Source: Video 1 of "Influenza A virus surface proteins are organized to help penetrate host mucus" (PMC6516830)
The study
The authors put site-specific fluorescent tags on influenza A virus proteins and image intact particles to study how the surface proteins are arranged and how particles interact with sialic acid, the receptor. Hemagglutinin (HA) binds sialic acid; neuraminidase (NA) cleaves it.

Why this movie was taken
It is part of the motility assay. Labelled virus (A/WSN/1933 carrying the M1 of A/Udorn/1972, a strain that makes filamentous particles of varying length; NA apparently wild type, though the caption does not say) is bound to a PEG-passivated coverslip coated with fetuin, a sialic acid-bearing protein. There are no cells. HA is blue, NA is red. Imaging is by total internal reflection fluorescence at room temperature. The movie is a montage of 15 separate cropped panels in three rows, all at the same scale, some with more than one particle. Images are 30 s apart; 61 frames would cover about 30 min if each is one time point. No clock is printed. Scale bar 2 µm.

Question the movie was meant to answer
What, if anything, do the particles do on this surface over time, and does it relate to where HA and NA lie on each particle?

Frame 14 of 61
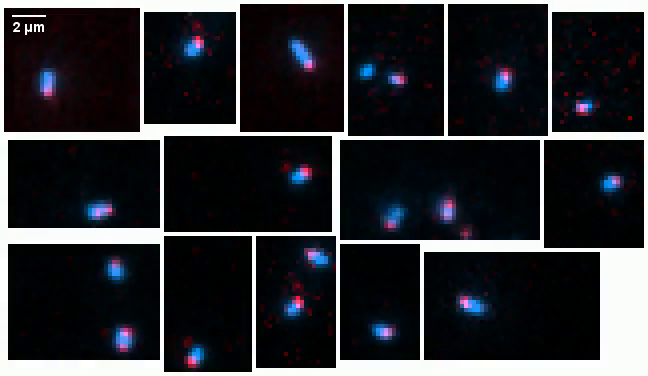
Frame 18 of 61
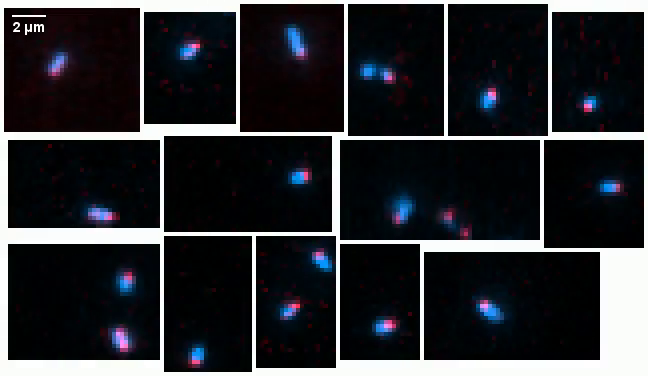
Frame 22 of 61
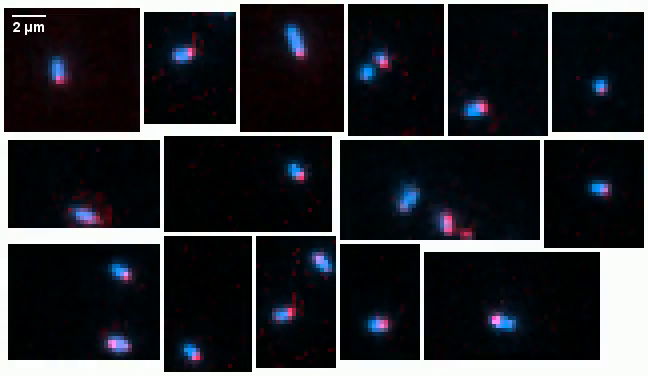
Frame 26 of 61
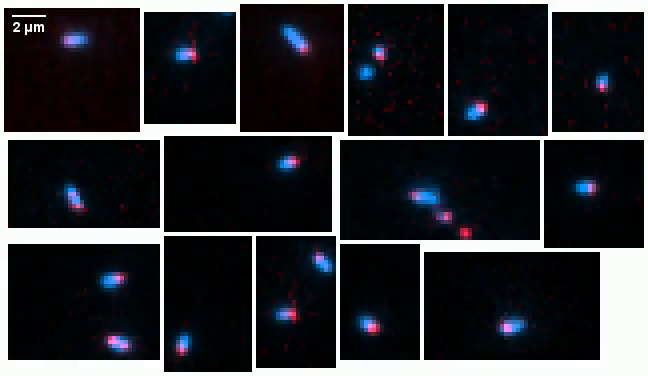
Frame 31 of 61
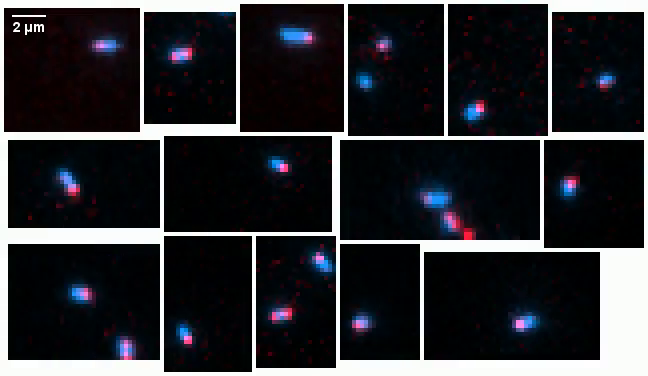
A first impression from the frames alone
NA-poor particle moves only after contact with an NA-tailed virion, and moves away from it. Frames: the NA-poor particle is nearly still for about 9 min. The NA-tailed virion arrives, slides along its side and leaves. At about frames 26-30 the NA-poor particle shifts roughly 0.5 µm away from the side the visitor occupied, then stays nearly still to the end. Inference: the visitor's NA may have thinned sialic acid on one side, so one virion's enzyme could release another in trans and set its direction. The notes give the timing; the direction of the shift is new support. Transient sticking and pushing, or chance, remains possible with one case.

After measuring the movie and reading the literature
One quiet flu particle jumped after a pass
In one pair of flu particles, the nearly still, neuraminidase-poor one jumped half a micrometre about three minutes after the other passed closest, but it was already creeping that way, and nothing here shows that the passing virus caused the jump.

The tests needed to show cause cannot be run here: many passages compared with matched times without a neighbour, with NA active and blocked, and a map of cleaved receptor. What exists is one jump of one particle.

Influenza particles in this assay hold on by HA and cut receptors with NA; those with an NA tail travel away from it. The claim is that a particle with almost no visible NA sat still until an NA-tailed virion brushed past, then moved away because the visitor's enzyme had thinned the receptors on one side.

The jump is real. It falls between frames 26 and 28 and measures about 0.48 µm, against a median step of 0.05 µm. It points within about 21° of directly away from the visitor. It is not stage drift, because the visitor moves the opposite way in the same minute.

Two parts of the description fail. First, the particle was already creeping in the jump direction before the visit, at about 0.02 µm per minute, and the main component of that creep was the same afterwards. Second, the jump came about three minutes after the closest approach (0.90 µm, frame 20), when centres were 1.42 µm apart and the images were separate. Contact itself cannot be resolved at this blur.

The enzyme account has further difficulties. The visitor's NA centroid never came nearer than 1.03 µm to the particle's centre, while cleavage trails in Figure 2B look narrow. There was no lasting release: the diffusion coefficient stays far below the paper's threshold for mobile particles. NA spread over the visitor's body could still have acted close by.

Eleven of sixteen other unique tracks make a jump of at least 0.4 µm after a quiet spell, two of them with the measured neighbour 3.3 and 5.8 µm away. Influenza A is already reported to mix crawling with abrupt gliding on fetuin. An ordinary hop is therefore the best account, at about 66%.

Several findings go against that. It is this particle's only jump and follows its only close visit. The visitor stepped oppositely at the same time. A small leftward creep, away from the visitor, appeared during the visit, though overlapping images may have biased that fit. The comparison particles carry NA, so none is a matched control. Mechanical coupling keeps about 18% and the visitor's NA about 10%.

The source paper analyses particles singly and describes no such pair in the parts read. The other two movies are single-virus simulations. Two particles appear twice in the montage and were counted once.

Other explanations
1. Mechanical coupling or crowding, then release (about 18%).
- For: A and B moved oppositely in y in the same 60 s, their images had overlapped, and A drifted slightly leftward during the visit.
- Against: centres were already 1.4 µm apart, beyond the fitted widths. B makes such jumps often: 15 two-frame steps over 0.35 µm.

2. The visitor's NA thinned sialic acid on one side of A (about 10%).
- For: direction; the leftward creep during the visit; B's NA end turned toward A at frames 23-26; cleavage trails are real.
- Against: B's NA centroid stayed at least 1.03 µm from A's centre. ECL trails in Fig. 2B look narrow by eye, not measured. There was no lasting mobilisation: D was 11 nm²/s before and 19 after by my fit, against the paper's mobile threshold of 100. NA dispersed over B's body could still act nearby.

3. A used its own weakly labelled NA.
- For: labelling efficiency is only known to exceed 50%, and an HA-only-looking spot in Fig. 2B is strongly ECL-positive, although ECL may also label the virus itself.
- Compatible with the best explanation and not separable from it, so given no share of its own.

4. Drift, focus or fit artefact for the main jump (about 3%). Against: opposite motion of B, stable fitted widths. The small leftward creep is more exposed to fit bias.

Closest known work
NEAREST: PMC5366856 (opened in passages). Influenza A on fetuin shows slow crawling with rare rapid gliding, affected by NA inhibitor. Same: abrupt jumps. Differs: 1 s imaging and NA-active virus; no neighbour analysis found in the passages read. What is left as new is one possible neighbour-linked jump of an NA-poor particle, which is unproven.
- PMC6516830 (source; opened): NA-tailed particles move away from their NA pole and leave cleaved trails. Same assay. Differs: no neighbour effect.
- PMC10214370 (opened in passages): the area a virus cleaves prevents other viruses from binding, so receptor removal acting on other particles is already in print. Differs: new binding, not displacement of a bound virion.
- PMC5752937 (opened in passages): influenza C directional motility; no neighbour effect in the passages read. The source paper cites this work for virions not retracing their steps.
- PMC6107293 (opened in passages): NA-dependent rolling measured in bulk; no pairwise effect found.
- PMC3445474 (abstract opening seen, not opened): bacterial NA rescues replication under an inhibitor. Differs: bulk infection.

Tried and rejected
- Drift and repeated frames: rejected.
- Change in A's creep with the visit: none beyond error in y; in x it became leftward during frames 18-26. This goes against the best explanation unless it is fit bias from the overlapping images, which I did not test.
- Contact-linked jump in another pair: row 2 panel 3 (minimum spacing 1.16 µm) cannot test it, since both particles carry NA and move throughout.
- Orientation change of A: too round (fitted axes about 1.4 by 1.2 pixels) for a usable angle.
- Independence of panels: row 2 panel 2 and row 3 panel 2 show the same track with x and y swapped (step correlation 0.996, residual 0.014 µm). Row 1 panel 2 and the lower particle of row 3 panel 3 are also the same track (0.989, 0.013 µm). Duplicates were removed, leaving 17 unique tracks among those long enough to follow; the pair studied is not affected.
- Not run: neighbour distance for every one of the 11 tracks with jumps; simulated overlap to measure fit bias.

